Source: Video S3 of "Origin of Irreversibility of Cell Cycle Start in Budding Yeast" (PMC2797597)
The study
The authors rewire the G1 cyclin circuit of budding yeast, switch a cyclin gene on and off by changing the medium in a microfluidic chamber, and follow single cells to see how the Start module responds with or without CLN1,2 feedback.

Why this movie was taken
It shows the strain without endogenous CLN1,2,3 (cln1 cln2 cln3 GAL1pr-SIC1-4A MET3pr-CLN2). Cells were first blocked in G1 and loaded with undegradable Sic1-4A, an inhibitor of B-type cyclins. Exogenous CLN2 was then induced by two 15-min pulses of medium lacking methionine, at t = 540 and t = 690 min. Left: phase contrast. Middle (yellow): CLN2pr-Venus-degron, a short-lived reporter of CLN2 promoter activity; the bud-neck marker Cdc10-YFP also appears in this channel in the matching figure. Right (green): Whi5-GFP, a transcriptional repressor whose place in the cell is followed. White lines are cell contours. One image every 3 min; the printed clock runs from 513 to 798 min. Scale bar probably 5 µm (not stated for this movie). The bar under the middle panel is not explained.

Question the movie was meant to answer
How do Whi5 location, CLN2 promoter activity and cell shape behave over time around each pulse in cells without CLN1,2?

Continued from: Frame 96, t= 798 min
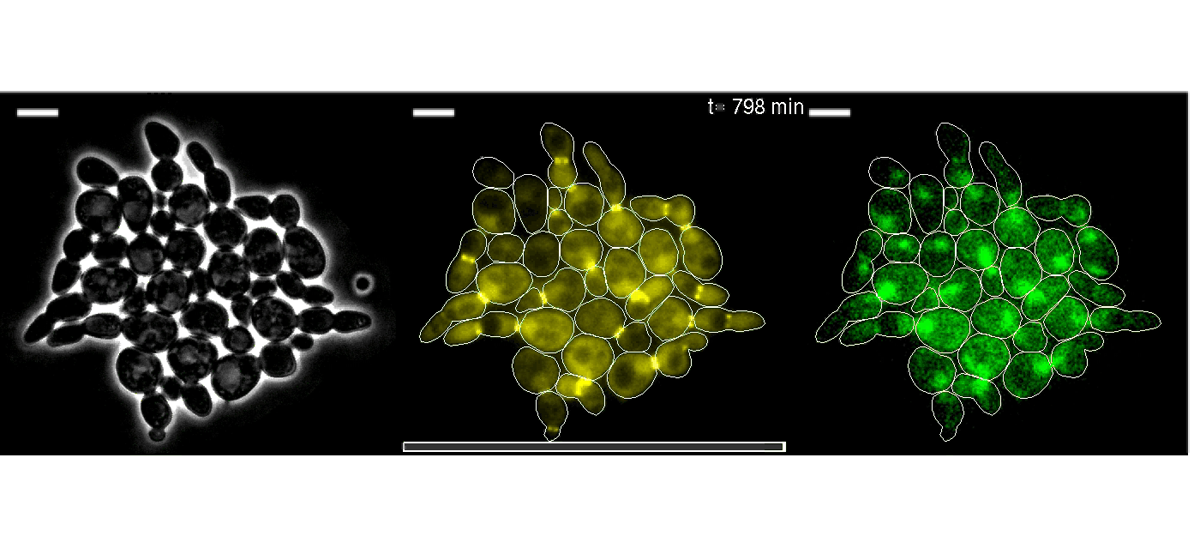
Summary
At Start, Cln-Cdk1 drives Whi5 from the nucleus, freeing SBF to transcribe G1/S genes and permitting budding. Normally, newly made Cln1,2 reinforce this. These cells lack CLN1,2,3, and Sic1-4A restrains B-type cyclins, so commitment depends on pulsed MET3pr-CLN2.

At 513 min the cells are unbudded, with nuclear Whi5 and a nearly dark CLN2 promoter. After the 540-555 min pulse, Whi5 leaves by 558-564 min, Venus rises from 564 min and buds grow by 570-579 min. Whi5 returns from about 597-609 min in most cells, bud lengthening slows, and Venus falls from 627-633 min to about half its peak by 693 min. The Cdc10-marked buds remain.

The 690-705 min pulse repeats the response: Whi5 is diffuse by 711-717 min, Venus rises modestly, and second buds grow mostly from the tips of first buds from about 723 min. Whi5 returns at about 747-762 min, and Venus may be starting to fall at 798 min. Both returns come roughly 45-50 min after the pulse ends in the typical cell, so Cln2 decay is the likely timer.

One mother-bud pair is an exception: Whi5 stays out until 651 min, then enters mother and bud together at 654 min. It probably escaped the Sic1-4A block and divided.

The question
The movie answers the question clearly for Whi5 and shape, and partly for the promoter. Whi5 exits and re-enters around each pulse: nuclear at 513 min, diffuse at 594 min, nuclear at 657 min, diffuse at 729 min, part-way back at 750 min and nuclear at 780-798 min. Venus rises and then falls after the first pulse (594 versus 657-693 min). The second rise sits on leftover reporter, and the movie ends before a convincing decline. Buds do not regress, but their fast lengthening is transient, and a new pulse makes second buds by 750 min. Commitment is therefore transient at the molecular level, with lasting morphology. The companion movie of *cln3 bck2* cells that keep CLN1,2 (Video S4) shows the contrast: after one 15-min pulse Whi5 stays out in most cells for over 200 min, Venus keeps rising for most of that time, and buds go on lengthening. This supports CLN1,2 feedback as what is missing here, with the caution that the strains also differ in BCK2.

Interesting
1. Second buds mostly arise at the far tips of first buds, although the mothers contain the Whi5-marked nucleus. Cln2-Cdk1 may cross the open neck and reactivate a distal polarity site; diploid daughters normally bud there using Bud8 (PMC3577668), but the ploidy here is not stated. The pattern is clear; the mechanism is a guess. Imaging Bem1 or Cdc42 activity, and deleting *RSR1* or *BUD8*, would test it.

2. One pair seems to complete real cycles. Its Whi5 re-enters two bodies abruptly within 3 min, its mother and daughter bud separately after the second pulse, and each new bud later gains a Whi5 spot. The blocked cells instead keep old Cdc10 necks while adding new bands (750 min). Too little Sic1-4A is a guess. The Whi5 pattern is clear; division itself is inferred. Tagged Sic1-4A with a histone marker would test it.

3. Returning Whi5 spots lie close to the neck (in 12 or 13 of 15-16 mothers at 603-657 min), whereas before budding they bear no such relation to the cell edge that septin will mark. The nucleus probably moves there despite the block on B-type cyclins. The necks stay bright while Whi5 is diffuse at 717 min without creating such spots, so spill-over from Cdc10 is not the main cause. A histone marker with labelled microtubules, and *kar9* or dynein mutants, would test the mechanism.

